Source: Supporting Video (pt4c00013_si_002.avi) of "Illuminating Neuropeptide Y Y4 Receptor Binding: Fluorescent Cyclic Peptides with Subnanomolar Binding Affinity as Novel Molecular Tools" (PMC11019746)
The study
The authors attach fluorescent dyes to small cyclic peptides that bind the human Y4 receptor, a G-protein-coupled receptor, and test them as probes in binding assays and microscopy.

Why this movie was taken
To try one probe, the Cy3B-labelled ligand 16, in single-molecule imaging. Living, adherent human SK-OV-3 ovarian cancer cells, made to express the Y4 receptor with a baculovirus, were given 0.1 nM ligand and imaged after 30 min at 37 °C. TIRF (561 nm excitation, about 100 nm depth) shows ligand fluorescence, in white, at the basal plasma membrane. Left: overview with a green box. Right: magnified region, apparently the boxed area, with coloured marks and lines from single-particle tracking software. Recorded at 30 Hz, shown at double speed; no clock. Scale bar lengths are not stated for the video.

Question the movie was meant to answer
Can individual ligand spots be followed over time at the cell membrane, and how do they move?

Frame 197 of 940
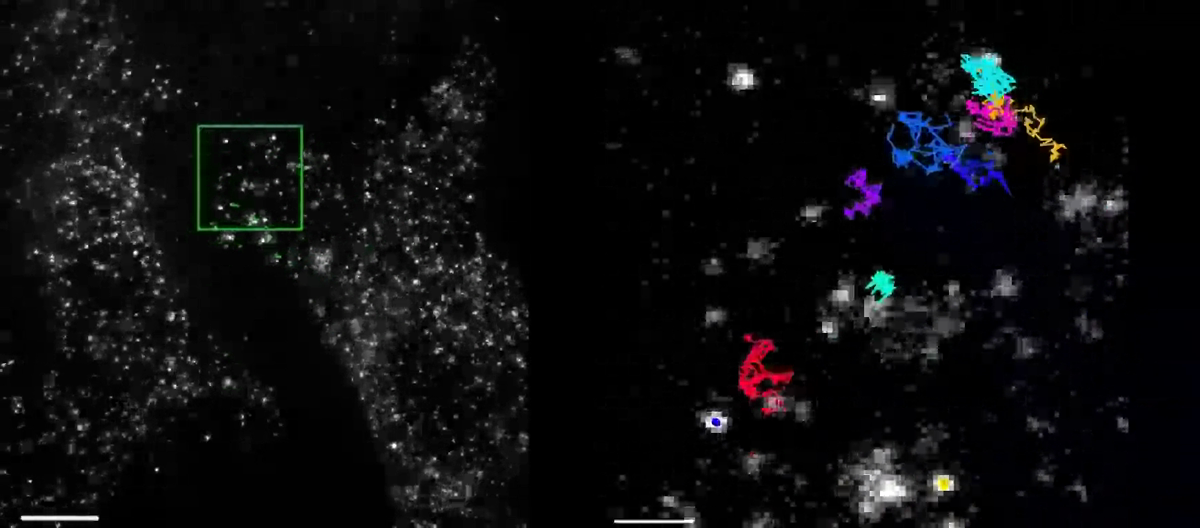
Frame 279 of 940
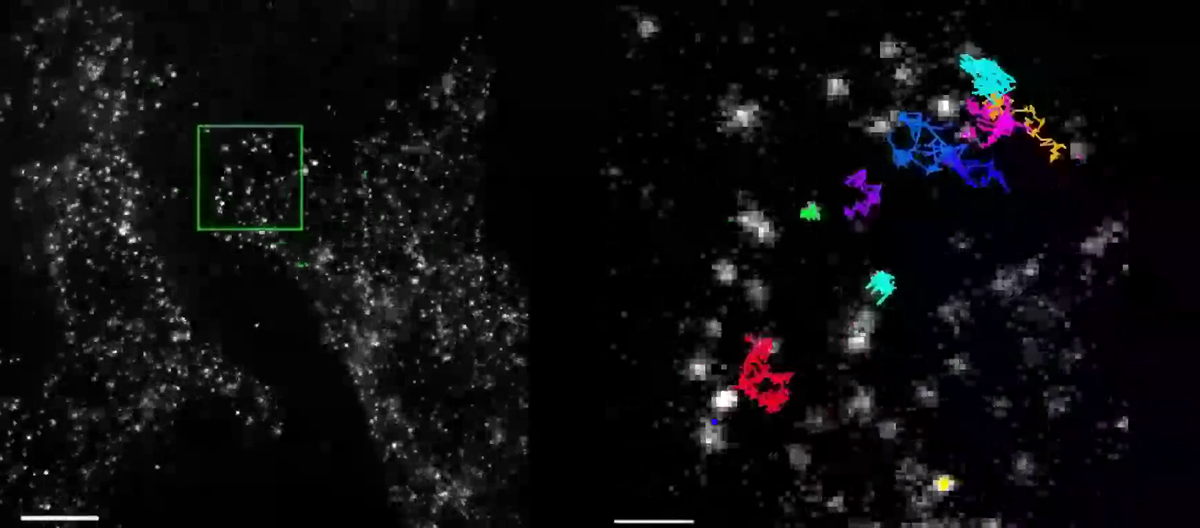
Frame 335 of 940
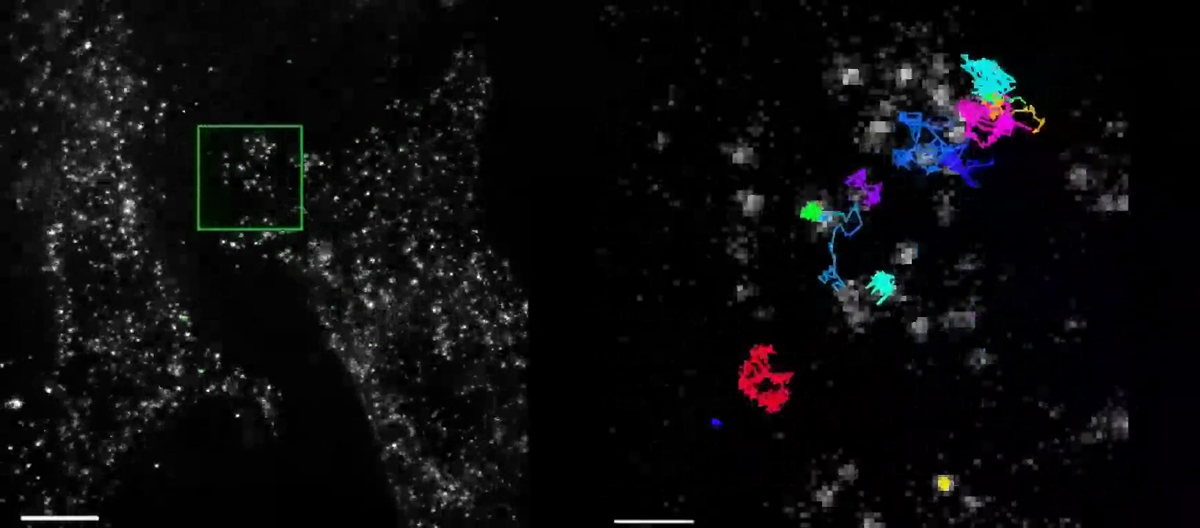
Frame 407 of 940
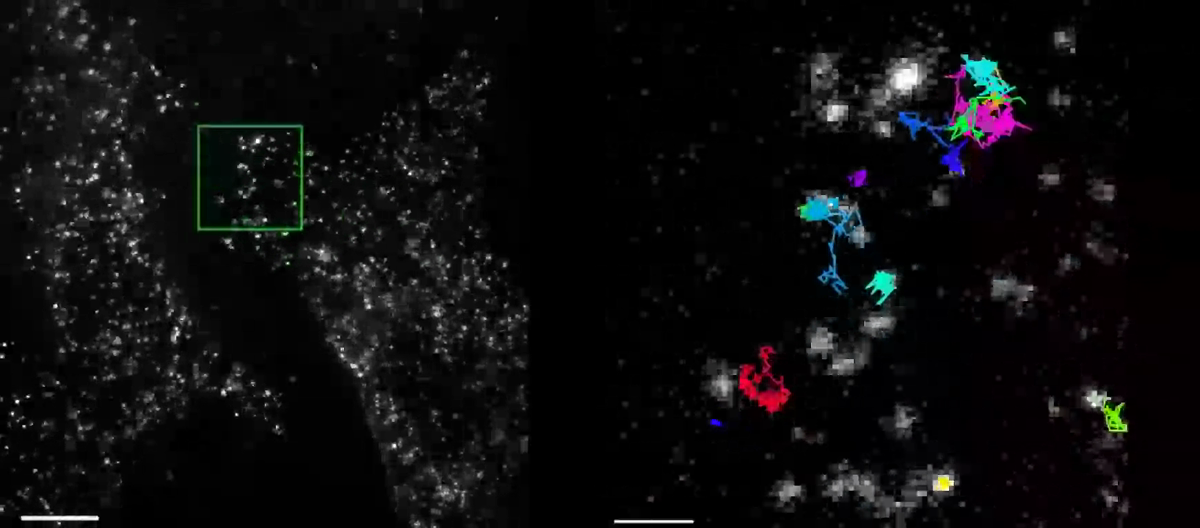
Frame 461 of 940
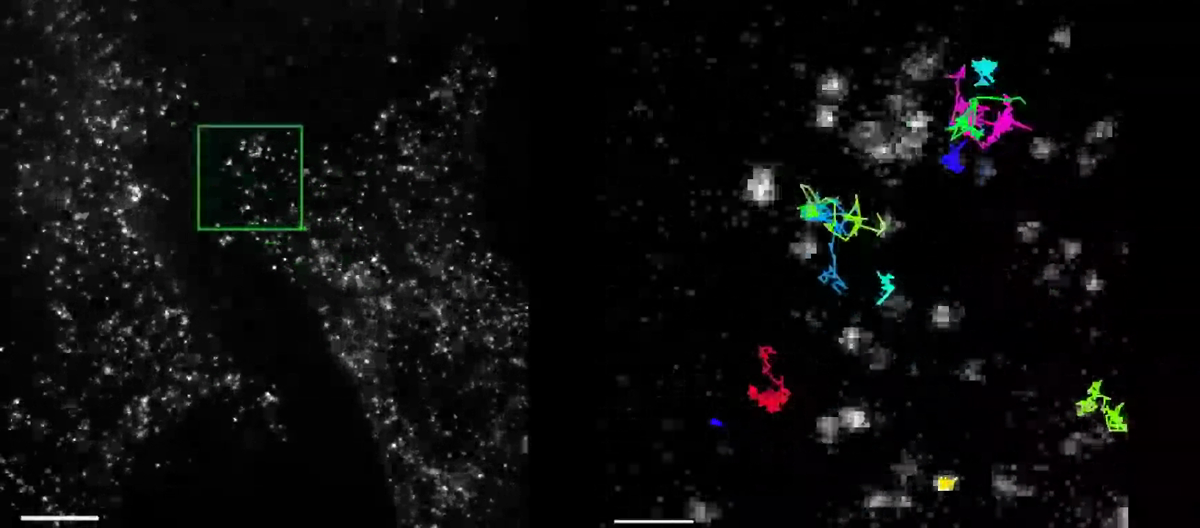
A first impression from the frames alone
Four tracks settle successively at one small membrane site over about 25 s. Tracks linger on nearly the same few-pixel patch from about frames 200, 345, 450 and 805. Two come in from outside; the others are first seen there. Actin corrals and coated pits are known to slow GPCRs, so a persistent local trap is a reasonable inference. However, bright neighbours overlap some arrivals, and chance reuse in a dense field has not been excluded.

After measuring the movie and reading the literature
One mostly lit spot behind four apparent arrivals
Four coloured tracks do gather on one tiny membrane patch, but the unmarked picture shows a stationary spot already there when both incoming tracks arrive, so the tracks cannot be counted as four molecules settling in turn, although one visitor may really have paused there for about a second.

The first reader saw four coloured tracks collect on one patch and proposed a trap that catches receptors in turn. All four overlays do collect there. Four successive settlings are not shown.

Two limits come first. The authors' track table is not available, so no handover of a label can be proved, and there is no clathrin or actin marker.

The coloured lines hide the spot, but the overview shows the area without overlay. There the patch is lit at 89-183, before any named track, then for most of 197-618, again at 671-699, and from about 803: 76% of kept frames after frame 86, against 4.5% at random places. Its displacement does not grow with time.

Two of the four tracks come in from outside. The patch was lit in 15 of 16 kept frames before blue, and in 8 of 16 before yellow-green, a crowded moment. For yellow-green the picture is clearest: it starts on a bright neighbour, neighbour and site spot merge, the neighbour leaves up-left, and the line settles on the spot left behind, whose brightness returns to its earlier level. I read this as an identity swap, in one of four tracks. Green and red begin where the spot switches on in place, as do 4 of 5 onsets after longer dark gaps; the fifth occurs beside a visitor.

Blue is mixed. The site's brightness roughly doubles at 353-379, while a steady control spot does not change. Spots rarely stay that long at non-static points (99th percentile 12 kept frames). A second molecule may really have paused there for about a second; several passers-by or an unresolved cluster remain possible.

In simulation, free walkers alone gave no settled track in 48 runs. Adding one fixed emitter with the observed dark gaps gave 1.2-1.9 on average, two or more incomers in 3 of 48 runs, and the full pattern in 1 of 48. So a fixed object is needed, but my simple linker seldom makes the whole pattern, which counts against swaps explaining everything.

Stationary episodes recur at 7 of 13 places in this one boxed region. Blinking, binding and trapping are not separated; the cause is untested.

The paper mentions confinement and barriers and leaves analysis aside. Figure 10, the graphical abstract and the supplement text show no tracks. Linking errors in dense data are known, and a GPCR study with the same software family cuts tracks short to limit them; immobile EGFR tracks cluster locally. The finding is mainly a labelling artefact on a stationary spot, with a small unresolved remainder.

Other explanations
(1) Membrane trap (pit, corral, hot spot) holding more than one molecule, ~0.2. For: doubled brightness during blue; stationary episodes recur at the same places (7/13); onset at 763 beside a visitor; simulation rarely gives two incomers. Against: neither incoming track is shown entering an empty site; brightness falls back after each doubling, so visitors do not replace the resident visibly. Cause untested. (2) New ligand binding to one immobile receptor or a glass site, ~0.1. For: in-place onsets; no wash stated in the Methods passage. Against: printed association constants of about 0.015-1.3 per nM per min (the flow-cytometry table is garbled in extraction, and values are at 22-27 C) give mean waits of about 8 min or more at 0.1 nM, versus gaps of 0.3-2 s; many receptors or 37 C would weaken this. (3) Small immobile cluster or vesicle with several emitters, ~0.2, overlaps the best explanation. For: doubled brightness, centre shifts. Against: fully dark gaps; usual peak near that of other box spots (54 vs 44). (4) Chance reuse with nothing fixed there, <0.02: 0/48 simulated, occupancy 0.76 vs 0.045.

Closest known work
Nearest: PMC5907143 (passages opened): linking errors in dense single-molecule data bias diffusion and mislead biology; same artefact class, no fixed-spot handover. PMC11701368 (passages opened): immobile EGFR tracks cluster in local areas over minutes with exchangeable labels; nearest to the trap rival, different receptor. PMC9307273 (passages opened): CCR5 GPCR, TIRF and Icy spot tracking, cut into 5-frame tracklets to limit tracking errors; restricted motion and large immobile spots after agonist. PMC5691105 (passages opened): temporary arrest of GPI-anchored proteins. PMC11615292 (passages opened): peptide PTH slow at the cell surface, glass-stuck ligand filtered. PMC11019746 (source, passages opened). Left as new: only the re-reading of this one site; no new biology.

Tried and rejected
Drift (<=0.1 px) and repeated frames: rejected. Chance crowding: rejected. Display scaling as the cause of doubled brightness: not supported, yellow control did not rise. Rapid exchange on one receptor: disfavoured. Positive control: always-lit yellow spot recovered at 1-645 and blue one at 1-277. First simulation (1.5-2.2 settled per 31 s) had no dark gaps and counted no joint outcome; a check replaces it. Corrected from my first draft: the statement that no empty interval occurs between 197 and 613 counted only gaps of 4 or more kept frames (409-413 is a 3-frame gap), and the lower association constant was misread.

